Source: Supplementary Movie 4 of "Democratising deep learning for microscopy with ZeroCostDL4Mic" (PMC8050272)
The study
The authors built a free, cloud-based set of notebooks that let biologists train deep-learning networks on their own microscopy images, and tested them on several kinds of data. One network, StarDist, is used to find nuclei.

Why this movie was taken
It is the example of joining StarDist detection to the tracking software TrackMate. MCF10 DCIS.COM lifeact-RFP human breast cells in a migration assay were labelled with SiR-DNA (nuclei) and filmed live on a spinning-disk confocal with a 20x objective, one picture every 10 min for about 14 h; the printed clock, read as h:min, runs from 00:00 to 14:10. Top row: whole field, scale bar 100 µm. Bottom row: the boxed region (ROI) enlarged. Columns, left to right: SiR-DNA input (grey); input with StarDist outlines (magenta); outlines with local tracks (green); SiR-DNA (blue) with outlines and tracks. Magenta and green are computer-drawn overlays, not fluorescence; StarDist passes nucleus centres to TrackMate.

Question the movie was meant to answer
Can the nuclei be detected and followed automatically over time, and how do the cells move?

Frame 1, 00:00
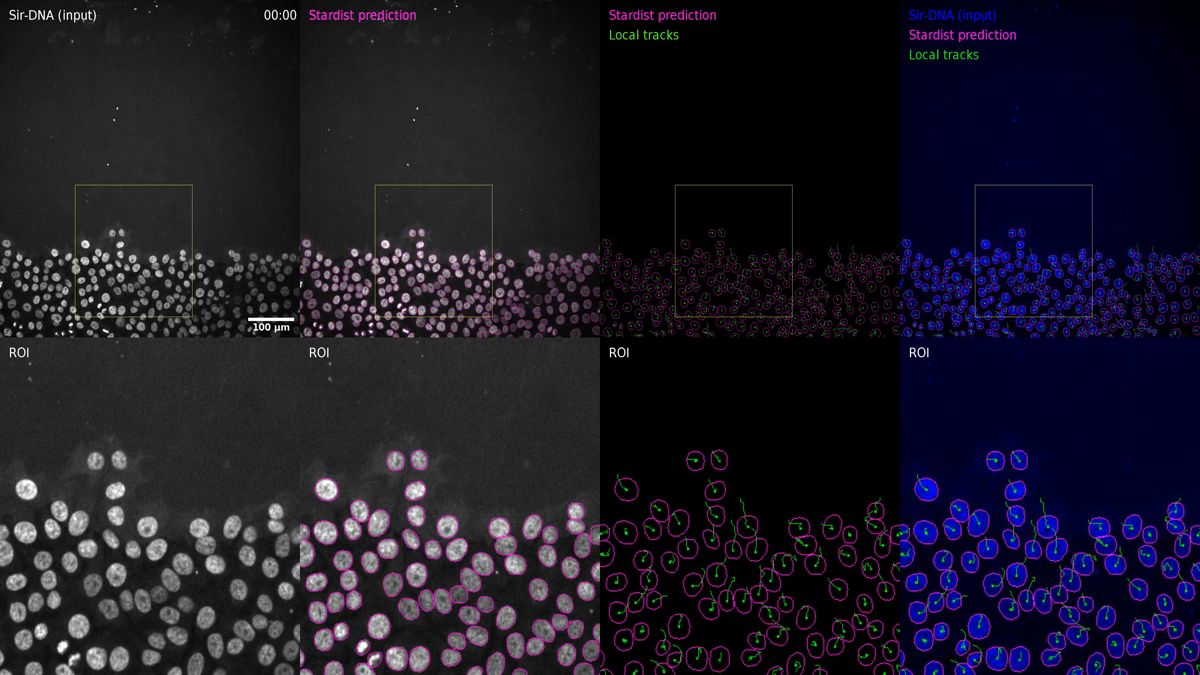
The cells are MCF10 DCIS.COM, a RAS-transformed human breast epithelial line that models ductal carcinoma in situ. They form a crowded sheet facing empty substrate. In epithelia like this, open space releases contact constraints: edge cells extend actin-driven lamellipodia and grip the substrate through integrins, while cell–cell junctions pass pulling forces to the rows behind. Lifeact-RFP would report that actin but is not displayed here; SiR-DNA shows only chromatin, so each nucleus stands in for its cell's position. The experiment asks whether StarDist and TrackMate can follow these nuclei well enough to show how the sheet advances.

At 00:00 the sheet is dense, and its front is already uneven. A pair of nuclei sits ahead of the margin with others lined up behind, and faint haze spreading beyond the pair is probably their thin protruding cytoplasm. This may be an early leader group, though a single frame cannot show that it is pulling followers. Most nuclei are smooth ovals with dark nucleoli, as in interphase; a few compact, very bright bodies deep in the sheet hold condensed chromatin, either mitotic or dying. StarDist separates even closely packed neighbours. Since tracks are already drawn at time zero, they must include upcoming positions, so they are not evidence of past movement.

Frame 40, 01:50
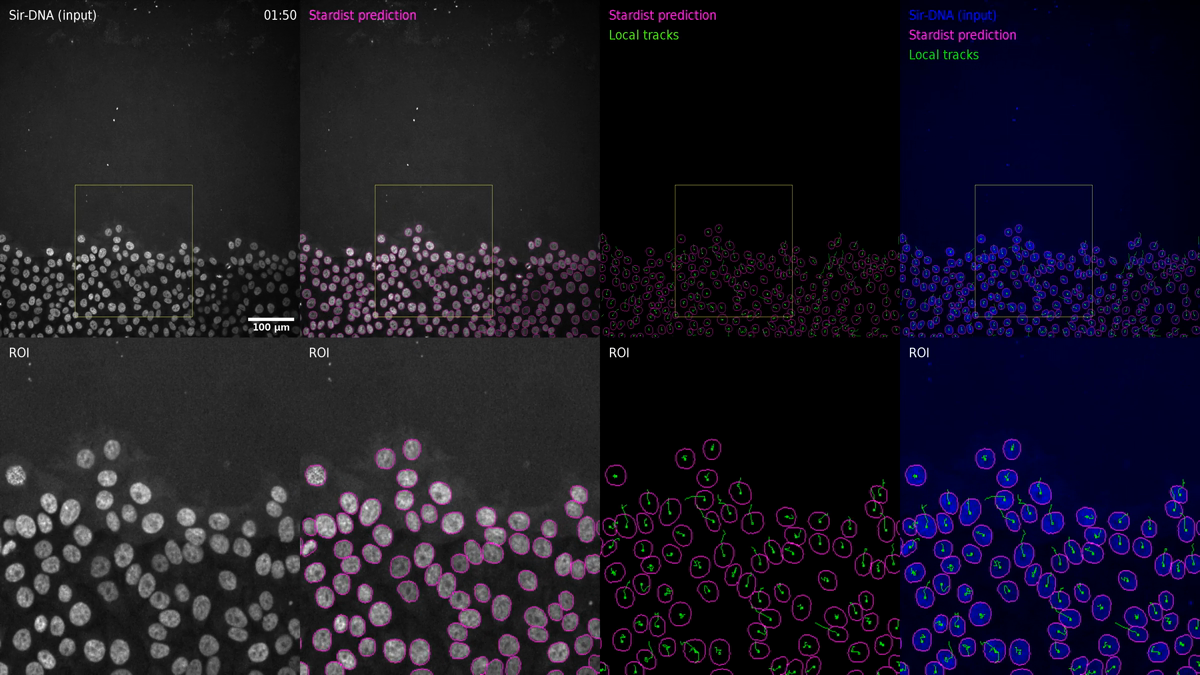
The sheet has begun to advance, but unevenly, and around the bulge the cells just behind the front are moving more than those at its tip. The lead pair barely shifts for about 50 min; one then moves about 10 µm forward while its partner slides mostly sideways. The two nuclei lined up behind close the distance, and a large neighbour at the bulge's flank travels almost 30 µm toward open space, so the bulge broadens and its column compacts. Faint haze still extends beyond the tip, fitting persistent lamellipodia. This weakens a simple picture of leaders towing passive followers here: rear cells may be crawling on their own protrusions or being pushed by crowding, and nuclei alone cannot separate these. Elsewhere along the margin, some nuclei hardly advance, while one front nucleus outside the enlarged region gains about 26 µm, so a slow front edge is not general.

The large bright nucleus beside the bulge also moves forward, and its chromatin has turned coarsely granular. It may be entering prophase; later condensation and division would confirm that.

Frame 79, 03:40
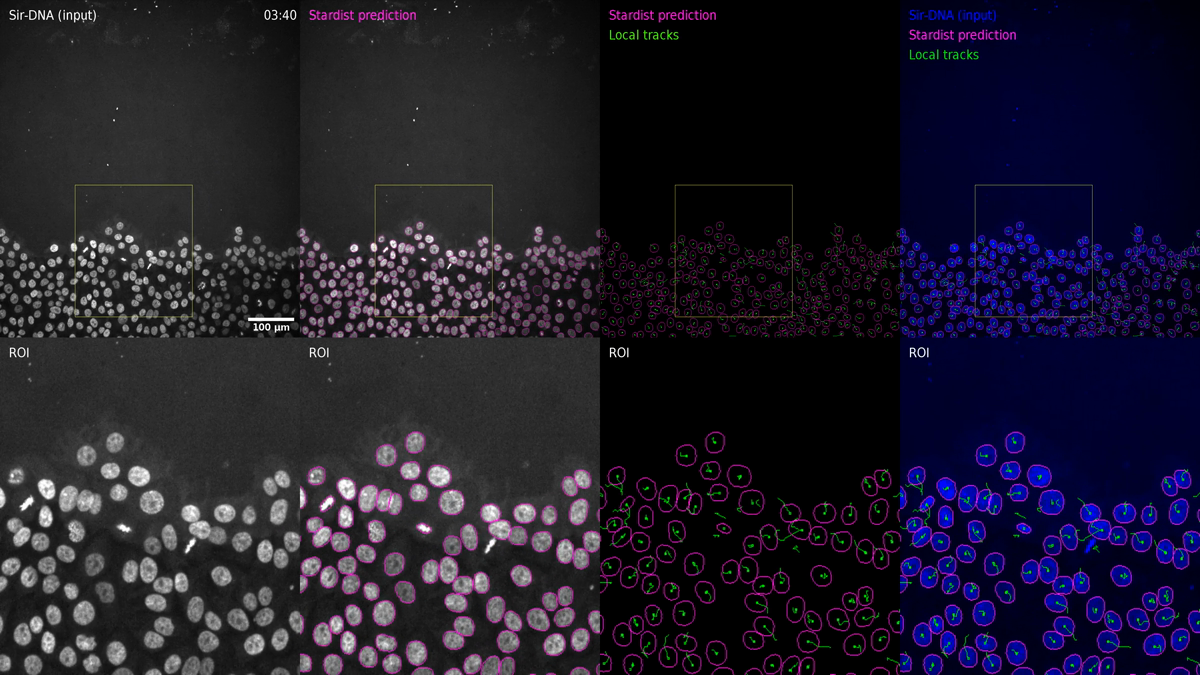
The sheet is now proliferating as well as migrating. Three cells a few rows behind the margin enter mitosis almost together: their nuclei look interphase-like at 03:00, become granular or clumped by 03:20, and form compact metaphase plates by 03:40, as spindles presumably align the chromosomes. Deeper in the sheet, another cell goes from a plate at 02:40 to two separating chromatin bars by 02:50. RAS signalling favours cycling, and in other epithelia stretch can trigger division (PMC6381790), but the clustering here could be chance. StarDist outlines two of the three plates and misses the third, so tracks may break at mitosis.

The presumed prophase cell beside the bulge did condense, but from 02:00 to 03:40 its chromatin stays as clumps and then a ring, with no plate seen in profile and no daughters. A prolonged prometaphase, held by the spindle checkpoint, fits best; slippage or death remain possible.

Meanwhile the lead pair gains about 3–6 µm and the large flank cell about 14 µm, so the bulge keeps filling from behind. Farther along the margin, one nucleus gains another 20 µm and now stands ahead of its neighbours, so a second tip is forming, this time with its front cell moving fast.

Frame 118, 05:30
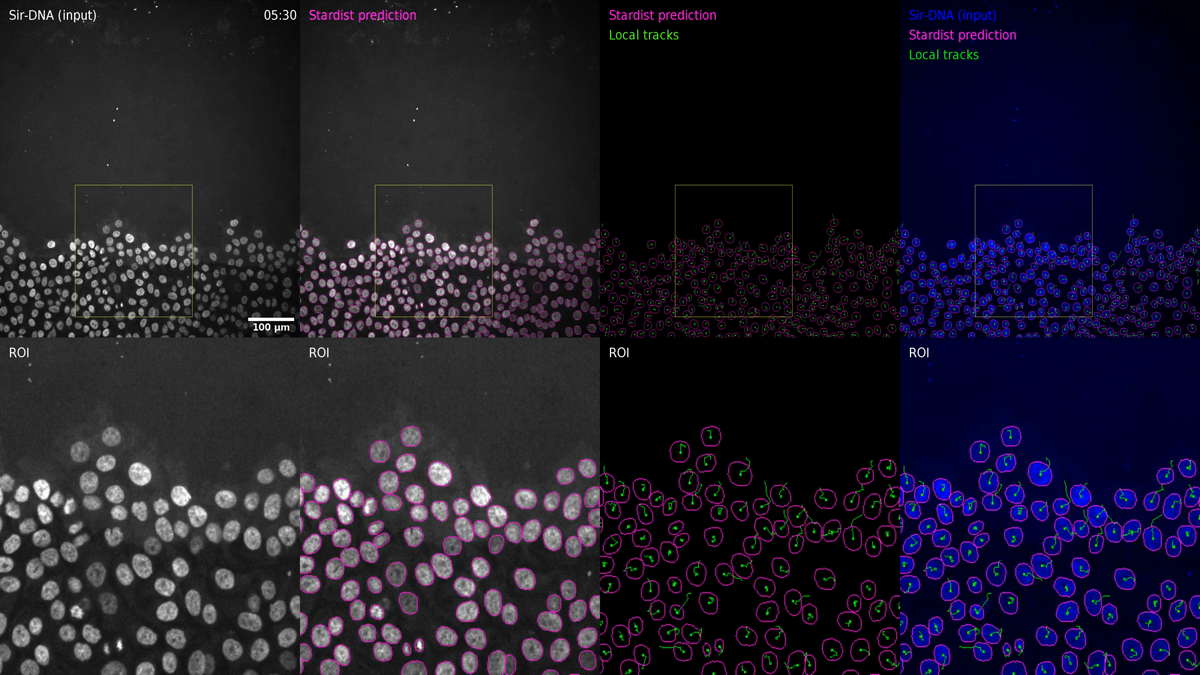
Division now dominates just behind the margin. All three cells at metaphase by 03:40 separate their chromosomes by 03:50–04:00 and form small daughter nuclei. The clearest case is the second-row cell just behind the large flank cell: its chromatin clumps at 03:50, forms a plate at 04:10 and splits into two sets by 04:30. By 05:30 its daughters have decondensed into smaller nuclei. Loss of cohesin between sister chromatids presumably releases them to the spindle poles. The daughters separate along the margin, so this division widens the sheet rather than extending it. On the bulge's other side, two more cells divide by 04:20 and 05:10. There, the cell condensed since about 02:00 compacts at 04:10, and two lobed nuclei lie in its place by 04:30, probably daughters of a delayed, tilted division. Deeper in, another cell reaches anaphase at 05:30.

The large flank cell stays in interphase but gains only about 2 µm. The lead pair advances about 3–5 µm and cells in the recess beside the bulge roughly 12–15 µm. The front is therefore levelling locally, perhaps through crawling into free space or crowding behind.

StarDist misses the second-row plate at 04:10, outlines it at 04:20 and loses the separating sets at 04:30, so lineage links there are unreliable.

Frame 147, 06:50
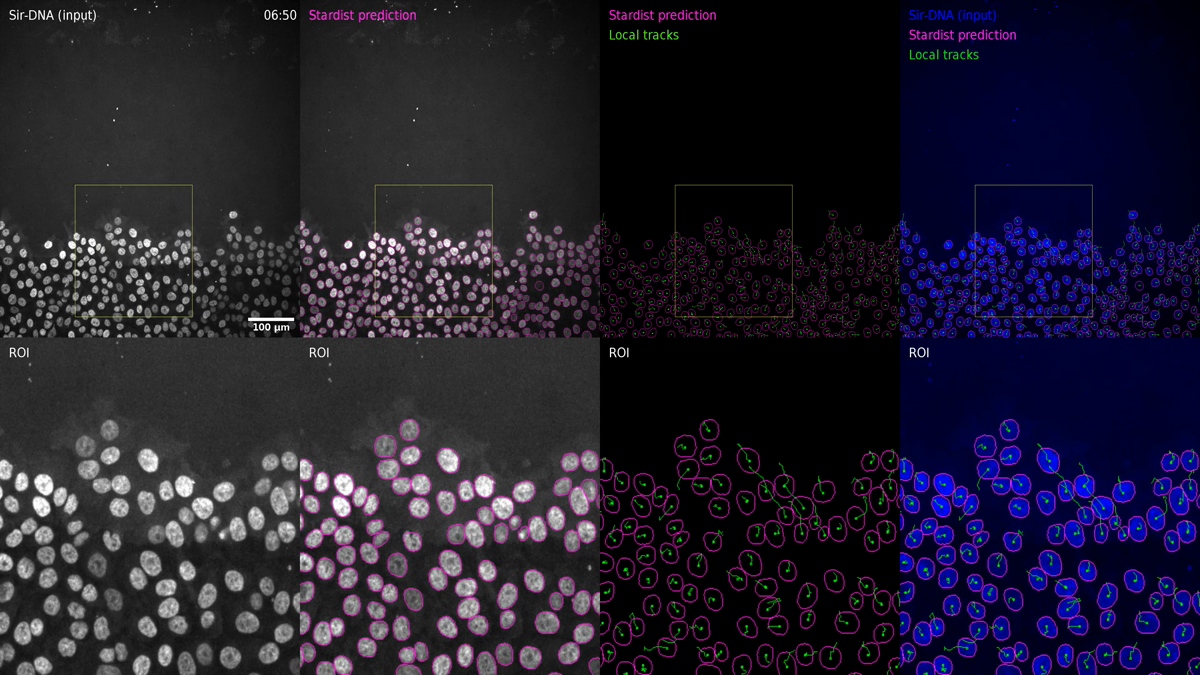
The cells flanking the bulge still advance faster than its lead pair, so the front there keeps levelling. The leaders gain only about 5–6 µm, while the large flank cell moves about 12 µm and cells in and behind the recess 6–14 µm. Faint haze now fans ahead of the flank cell too, so it is probably extending its own lamellipodium rather than only being pushed. Elsewhere along the margin, a lone front cell advances about 18 µm with others lined up behind it, so slow leaders are not the rule here.

Just behind the front, another cell divides with its spindle probably tilted out of the sheet's plane. Its chromatin breaks into bright clumps at 05:50, aligns into a plate by 06:20 and splits at 06:30, when a faint set appears apart from a bright one. The sets are about 13 µm apart at 06:50 and still unequal in brightness, probably because one lies farther from the focal plane; truly uneven segregation cannot be excluded. Two separating sets after a plate argue against apoptotic fragmentation. StarDist outlines the plate at 06:20, loses both sets at 06:30 and outlines them again by 06:40, so the mother–daughter link is fragile.

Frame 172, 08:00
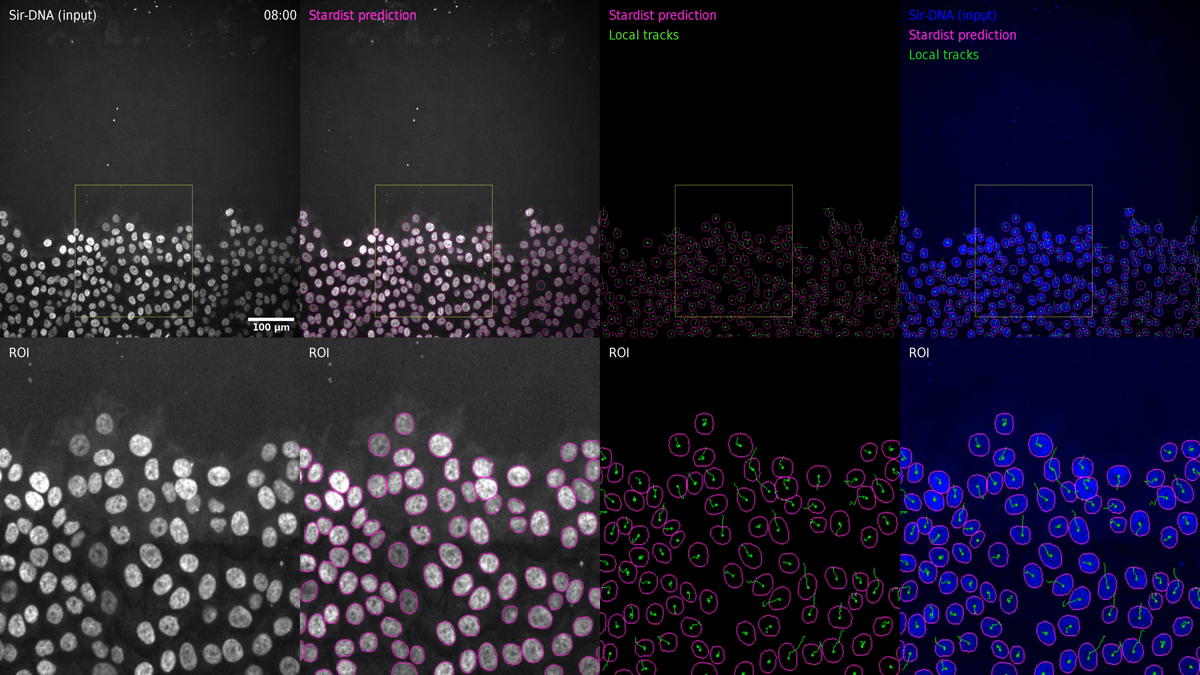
The front keeps levelling around the bulge because cells beside and behind it outpace its leaders. The foremost nucleus gains only about 5 µm and its partner hardly advances, while the large flank cell moves roughly 13 µm and draws level with that partner. Several recess cells advance about 13–18 µm. Faint haze persists ahead of the bulge and flank cell, so their lamellipodia probably remain active; slow leaders could reflect weak net traction or tension from their neighbours. The lone leader farther along the margin now gains only about 6 µm, so its lead was not sustained at the earlier pace.

The cell that split behind the front completes its division: from about 07:10 its unequal chromatin sets loosen into two small, dimmer, partly lobed nuclei, still present at 08:00. Apoptotic fragments would normally stay condensed, so this decondensation supports a tilted anaphase followed by nuclear re-formation. The lobing could be normal early re-formation or uneven segregation. No clear new metaphase plate appears among the enlarged cells at 08:00, suggesting that the local burst of divisions has eased.

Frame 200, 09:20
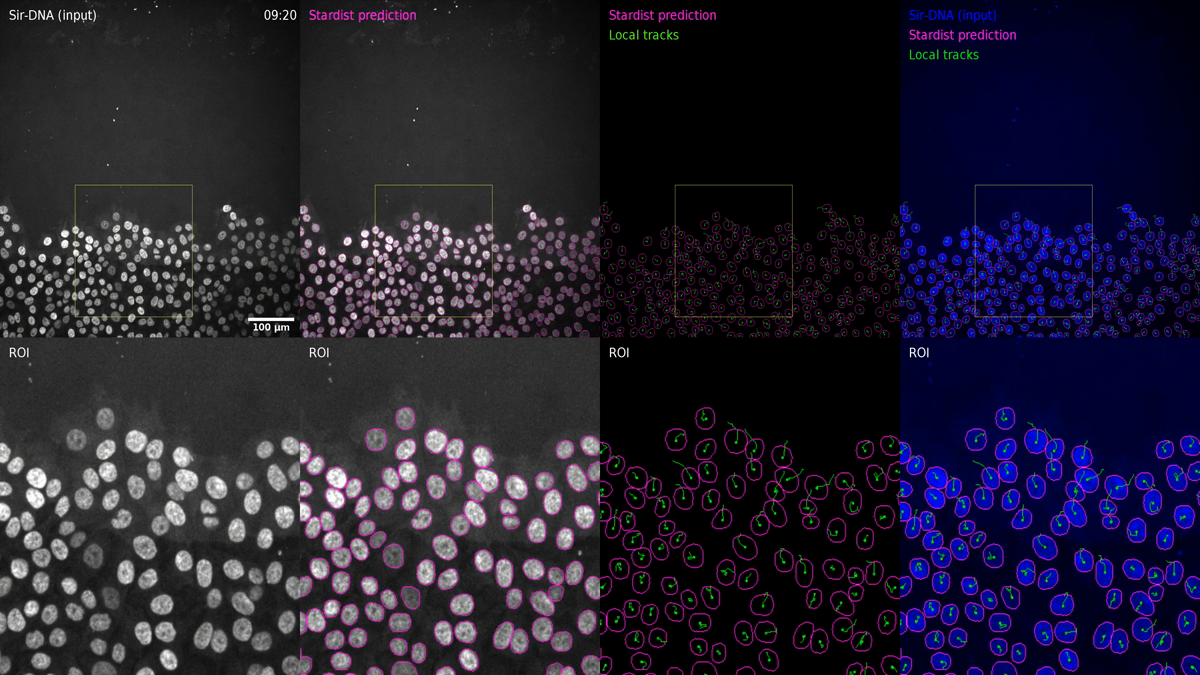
The front has become more even along the bulge because a second-row cell is moving up, not because its edge cells have sped up. The large flank cell, previously faster, now gains only about 4 µm, like the lead pair. The nucleus just behind it advances roughly 15 µm, mostly after 08:20, and reaches its side. Haze still extends beyond the leaders, so slowing need not mean lost lamellipodia. Probably protrusion continues without much net advance, while followers crawl into space or are pushed there.

Speed is also very local. Two recess nuclei advance about 8 µm, a neighbour stalls or slips back several micrometres, and the edge pair beyond them barely moves, so the sheet is not advancing as one rigid unit.

The two daughters of the tilted division remain small and lobed and lie slightly closer, about 13 µm apart instead of 16 µm. Such a small shift could come from respreading or from neighbours moving them; without cell borders, incomplete cytokinesis cannot be excluded. No clear new metaphase plate appears nearby, consistent with the lull in division.

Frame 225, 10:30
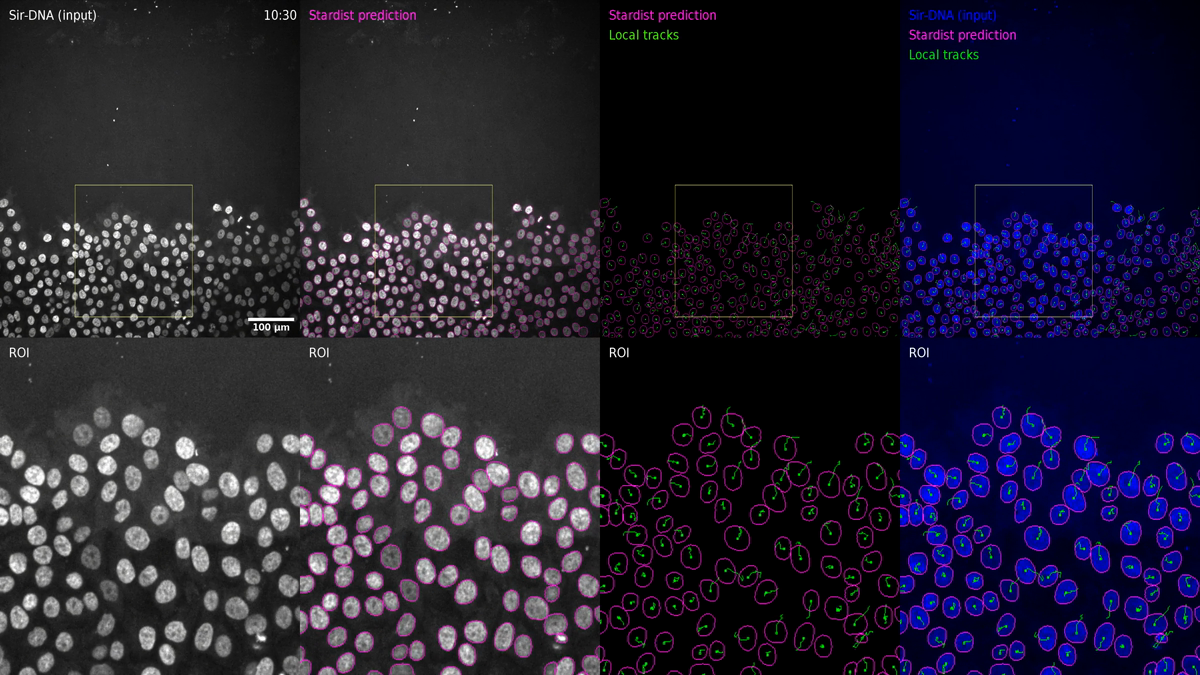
The bulge has become a broader front because the large flank cell surges again, advancing about 14 µm to draw nearly level with the foremost nucleus. That leader makes almost no forward progress, its partner gains only about 5 µm, and the next cells along the flank follow by roughly 8–10 µm. Haze still extends beyond the nuclei, so the lamellipodia probably persist. The flank cell's slow-then-fast progress fits traction and neighbour tension that shift from hour to hour, rather than a fixed leader role.

The two small daughters behind the front move forward together and end about 16 µm apart, close to their spacing at 08:00. They have not spread far from each other, so nuclear spacing alone does not settle whether cytokinesis finished.

The lull in mitosis is ending. Behind the lone leader farther along, one cell passes from a plate at 10:00 to two separated chromosome sets by 10:20–10:30, and its neighbour forms a plate by 10:30. Deep in the sheet beside the bulge, another cell shows clumped chromatin at 10:00 and a bar-like body by 10:10, probably a metaphase plate, still condensed at 10:30. The deep cell's track becomes tangled, so its lineage is unreliable.

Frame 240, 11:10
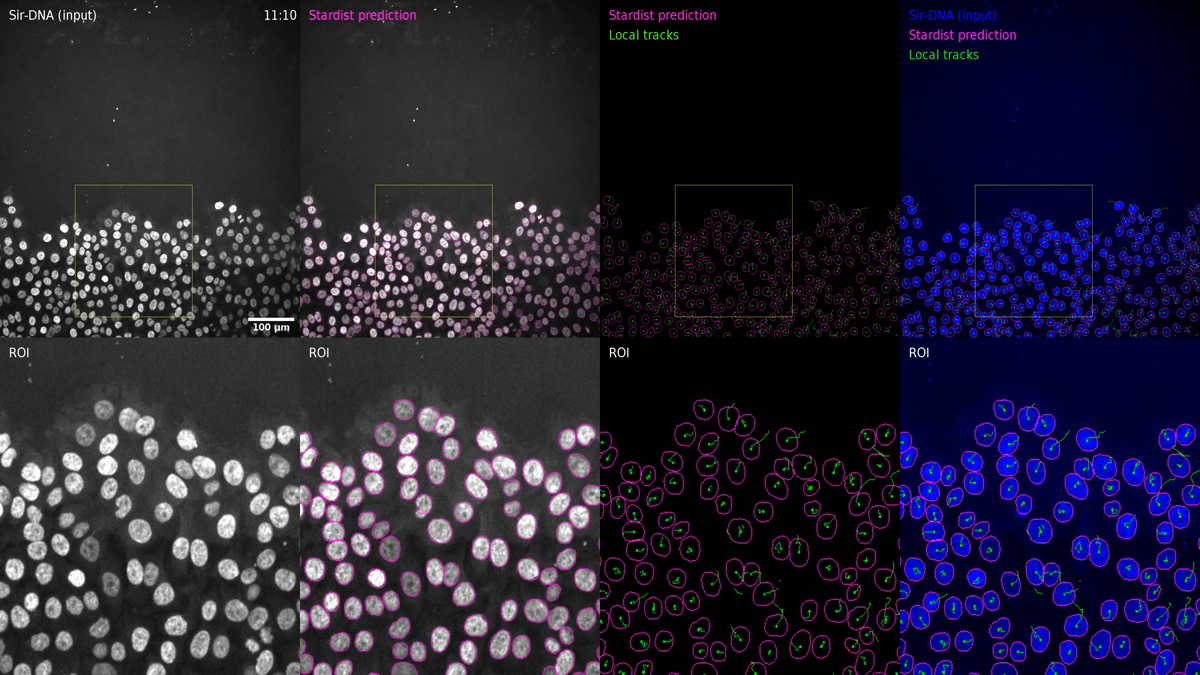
Cell division is picking up again while the front creeps on. The condensed chromatin body deep in the sheet splits into two sets by 10:40–10:50, and only small daughter-like nuclei remain by 11:10, so it was a metaphase plate that went through anaphase. Behind the lone leader farther along, the second cell's plate splits at 10:50 and leaves two small bright bodies at 11:10, while the daughters of its neighbour, which split first, have already decondensed. Several rows behind the bulge, another nucleus brightens from 10:20 and looks round and nearly uniform by 11:10. It does not shrink, and the display is close to saturation there, which would hide chromatin texture. Neither mitotic condensation nor pyknosis is therefore shown; high DNA content or dye uptake is as likely.

At the bulge, the foremost nucleus moves forward again by about 6 µm, while its partner hardly advances. The large flank cell gains about 5 µm, and its neighbour gains roughly 10 µm and packs against it. The cells thus trade speed again, fitting traction and neighbour tension that keep shifting rather than fixed leadership.

